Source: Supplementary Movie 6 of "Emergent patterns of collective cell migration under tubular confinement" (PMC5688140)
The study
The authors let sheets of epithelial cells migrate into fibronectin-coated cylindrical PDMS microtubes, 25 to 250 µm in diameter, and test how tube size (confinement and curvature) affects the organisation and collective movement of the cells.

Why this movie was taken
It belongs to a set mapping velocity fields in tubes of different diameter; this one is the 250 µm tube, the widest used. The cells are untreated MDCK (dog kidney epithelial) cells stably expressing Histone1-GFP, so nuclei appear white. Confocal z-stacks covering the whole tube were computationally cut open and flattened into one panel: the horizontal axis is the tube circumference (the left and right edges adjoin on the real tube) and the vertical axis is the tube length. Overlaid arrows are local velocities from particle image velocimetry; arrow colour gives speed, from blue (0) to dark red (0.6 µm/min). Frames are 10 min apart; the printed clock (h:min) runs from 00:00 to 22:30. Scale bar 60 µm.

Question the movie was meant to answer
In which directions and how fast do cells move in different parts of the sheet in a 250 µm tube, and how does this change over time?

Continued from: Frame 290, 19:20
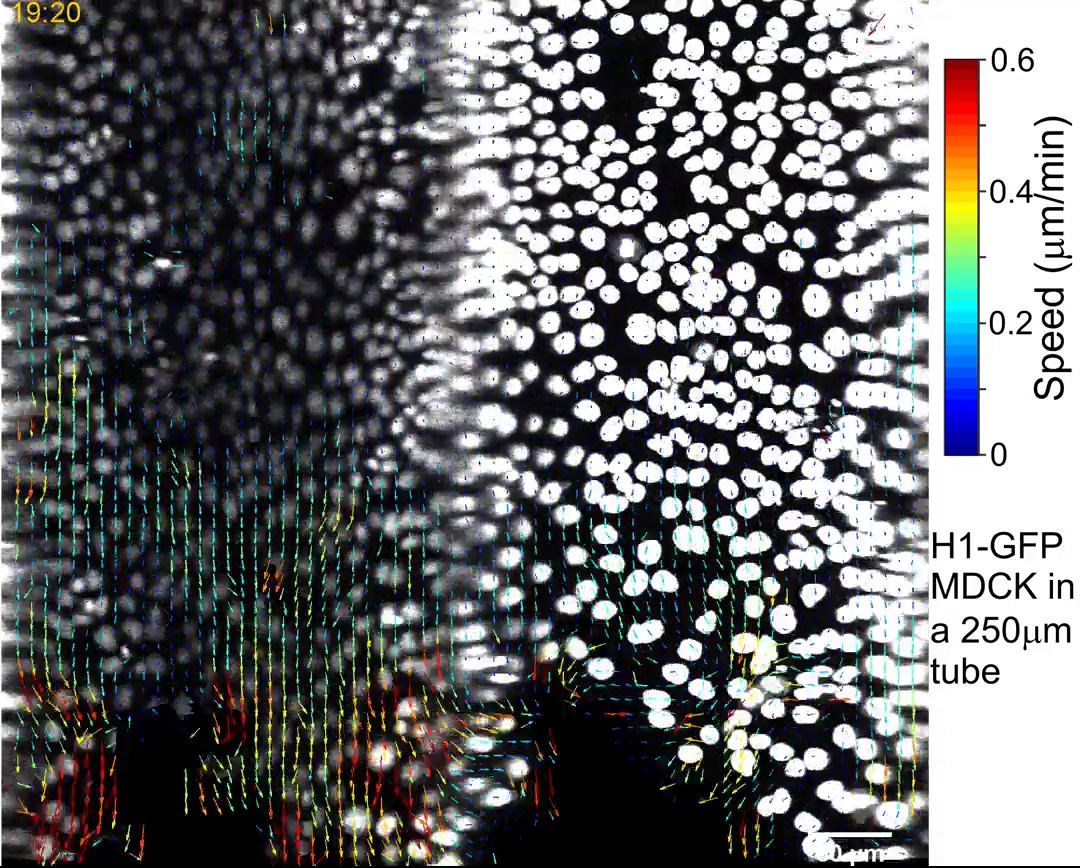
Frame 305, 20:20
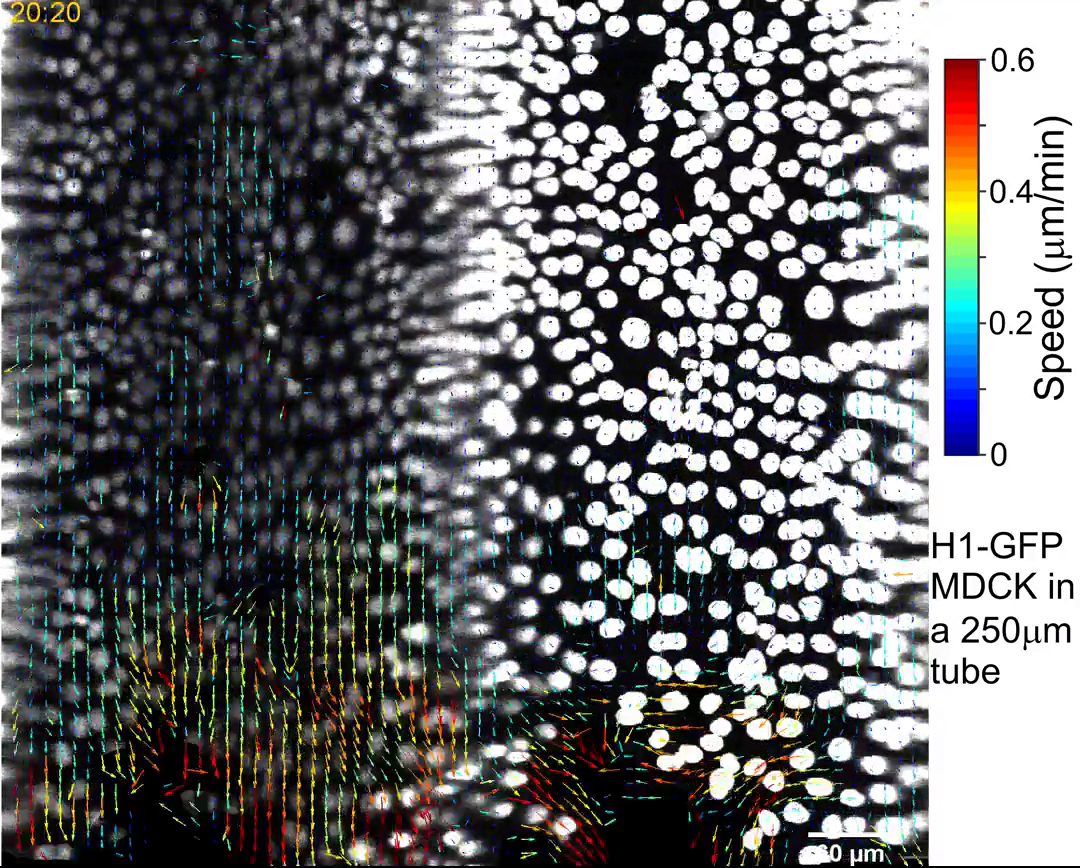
The lobe's stalled edge is moving again, and with the bay stream it is closing the bare wall between them. The crowded group near the lobe's tip first moves down the tube, then turns obliquely toward the bay from 19:40. By 20:10–20:20 it crosses almost circumferentially at about 0.4–0.5 µm/min. Flank edge nuclei ahead shift roughly 20 µm the same way, so the packed followers probably helped release them, by pushing or by repolarising together. Moderate axial flow persists several rows back, while the deep interior stays slow. Facing stream cells veer toward the lobe; the fastest arrows lie over nearly nucleus-free wall, so their exact speed is uncertain.

The bay stream's fast zone, which seemed to be breaking up, re-forms at 19:30–20:00. By 20:10–20:20 it disperses as flow of 0.3–0.4 µm/min spreads rearward along the lobe-facing side, so the relay has restarted. Nucleus-poor gaps behind the fast cells fit stretching. Finger-side cells slow but angle into the pocket, which narrows as cells at its head run down the tube.

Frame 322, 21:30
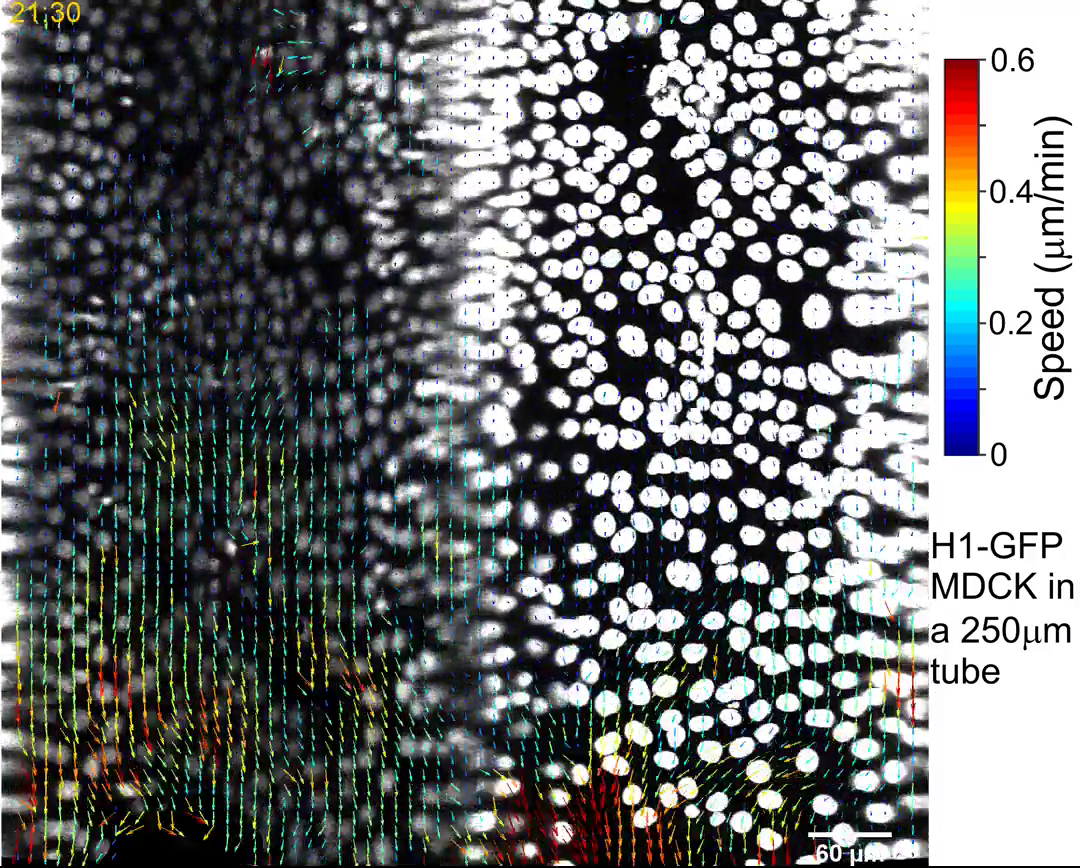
The lobe and bay stream have largely closed the bare wall between them within the imaged length. Lobe-tip and flank cells first move almost circumferentially, then turn obliquely and down the tube as the gap shrinks. Speeds at or above 0.6 µm/min span several rows by 20:50–21:00, then retreat to the bay-side edge by 21:30. Their sequential turning toward the remaining opening fits crawling into free space better than purse-string closure. Followers respond late: from 21:10, flow of about 0.2–0.4 µm/min spreads several rows back, and nuclei sit farther apart near the front, consistent with stretch-driven recruitment. The deep interior stays slow.

As the lobe surges, the bay stream slows from its peak at 20:30–20:40 to mostly 0.3–0.4 µm/min, yet aligned flow of about 0.2 µm/min or more again reaches roughly 350 µm behind its front. That is long but not unprecedented: bay flow extended about 450 µm back at 10:40. Cells at the pocket's head advance about 50 µm and shrink its visible part, but a bare opening remains at the limit of view. Cells along the seam also quicken from about 21:00, so flow down the tube now spans much of the circumference.

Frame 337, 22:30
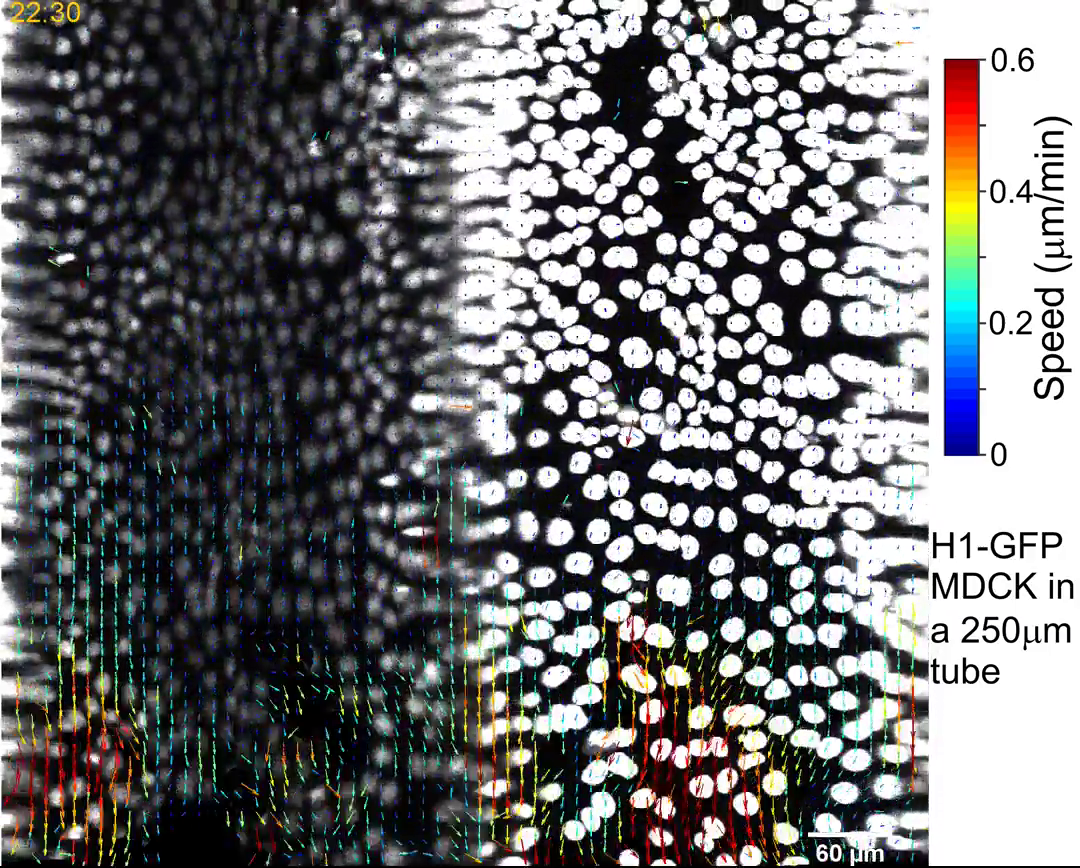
The lobe now moves mainly down the tube, and fast migration passes from its bay-side edge to its centre. Until 21:50 its followers still flow obliquely toward the former gap; by 22:10–22:20 several front rows share axial flow near 0.6 µm/min, and by 22:30 the fast zone reaches roughly 150 µm behind the visible front. With the side opening closed, cells probably repolarise toward the remaining space down the tube and recruit rows behind through junctional stretch. Cells across the former gap turn axial first, peaking near 0.6 µm/min at 21:40–21:50 and easing to about 0.3 µm/min by 22:10–22:20 as the lobe's centre takes over; the join may transmit motion, or both sides may respond to the same open wall. Deeper lobe rows scarcely shift; a hazy nucleus behind the fast rows from 22:10 is probably mitotic.

The bay's deep relay fades to about 0.2 µm/min or less, while its seam-side stream stays fast. A nucleus-poor patch drifts down the tube with its neighbours, consistent with stretched cells. The older pocket remains open at the visible limit. Even after 22 h, this wide sheet migrates in shifting local streams, fastest near the front.

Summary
MDCK cells line the tube as a sheet, probably crawling by integrin-based traction and passing forces through cadherin junctions. At 00:00 one sector led as a lobe, about 320 µm ahead of a bay. By 03:00 the lobe's tip had stalled while bay cells advanced. They reached about 0.6 µm/min by 05:50 and split into two streams. The finger passed the lobe by about 09:00, behind one nucleus that stayed at its tip from 08:10 until leaving view near 14:00. The bay stream, at about 0.75–0.8 µm/min, drew level with the lobe near 12:10 and passed it around 13:00. The lobe moved in bursts, its edge cells turning toward whichever open wall adjoined them. A strand bridged the streams from 12:50 but parted at about 14:10; bay followers filled the pocket behind it by 14:30, while a later pocket persisted to the end. Lobe and stream cells largely closed the bare wall between them by 21:30, and by 22:30 lobe cells had turned back down the tube at about 0.6 µm/min. Cells divided repeatedly, even at the lobe's leading edge (15:20). Lamellipodia, junctions and forces were not labelled, so the mechanism is inferred.

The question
Largely answered for this tube. Within about 120 µm of the front, median speed rose from about 0.25 µm/min (first 2.5 h) to 0.44 µm/min (05:00–12:30), then fell to about 0.35 µm/min; the fastest tenth exceeded 0.8–0.9 µm/min at 07:30–15:00. There, about 75% of motion lay within 30° of the tube axis at 05:00–10:00 but only about 50% at 15:00–17:30, when cells turned obliquely or circumferentially beside gaps. More than about 220 µm behind the front, some 80% stayed axial from 05:00, but median speed fell from about 0.24 µm/min (07:30–10:00) to 0.09 µm/min (20:00–22:30). The lobe's interior was slow but not uniform: about 0.25 µm/min at 05:00–08:00 and 0.05 µm/min or less by the end. Limits are the saturated speed scale, dim bay nuclei, leaders leaving view from about 14:00, and a single tube without a diameter comparison.

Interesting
1. Motion repeatedly spread rearward from fast edge rows (12:50, 16:40, 20:20–21:30). Backward velocity waves and front-to-rear ERK waves are known in flat MDCK sheets (PMC5990758, PMC8548211), so stretch-driven recruitment is plausible. Confidence is moderate. Test with an ERK sensor, and MEK inhibition or α-catenin depletion.

2. The initial leading lobe stalled and was overtaken by the finger (09:00) and the stream (about 13:00). Lobe tip cells changed places, yet one finger cell led for more than 5 h. In flat MDCK sheets followers help select leaders (PMC6110746), so leadership may depend on follower supply. Confidence is high for the overtaking, low for the cause. Test by ablating leaders or followers.

3. The deep sheet slowed while nuclei accumulated. In the lobe, density 100–200 µm along the imaged tube rose from about 20 to 25 per 10,000 µm², and counts beyond the first 60 µm rose from about 100 to 225 by 20:00. Flow from deeper tube supplied only about 50, so division probably supplied more than half. Crowding may jam the interior, although bay density changed little and the front also moved away. MDCK sheets migrate with division inhibited (PMC5990758), so division need not drive the flow. Confidence is moderate for the source of cells, low for jamming. Test with division block and ablation that opens space deep in the sheet.

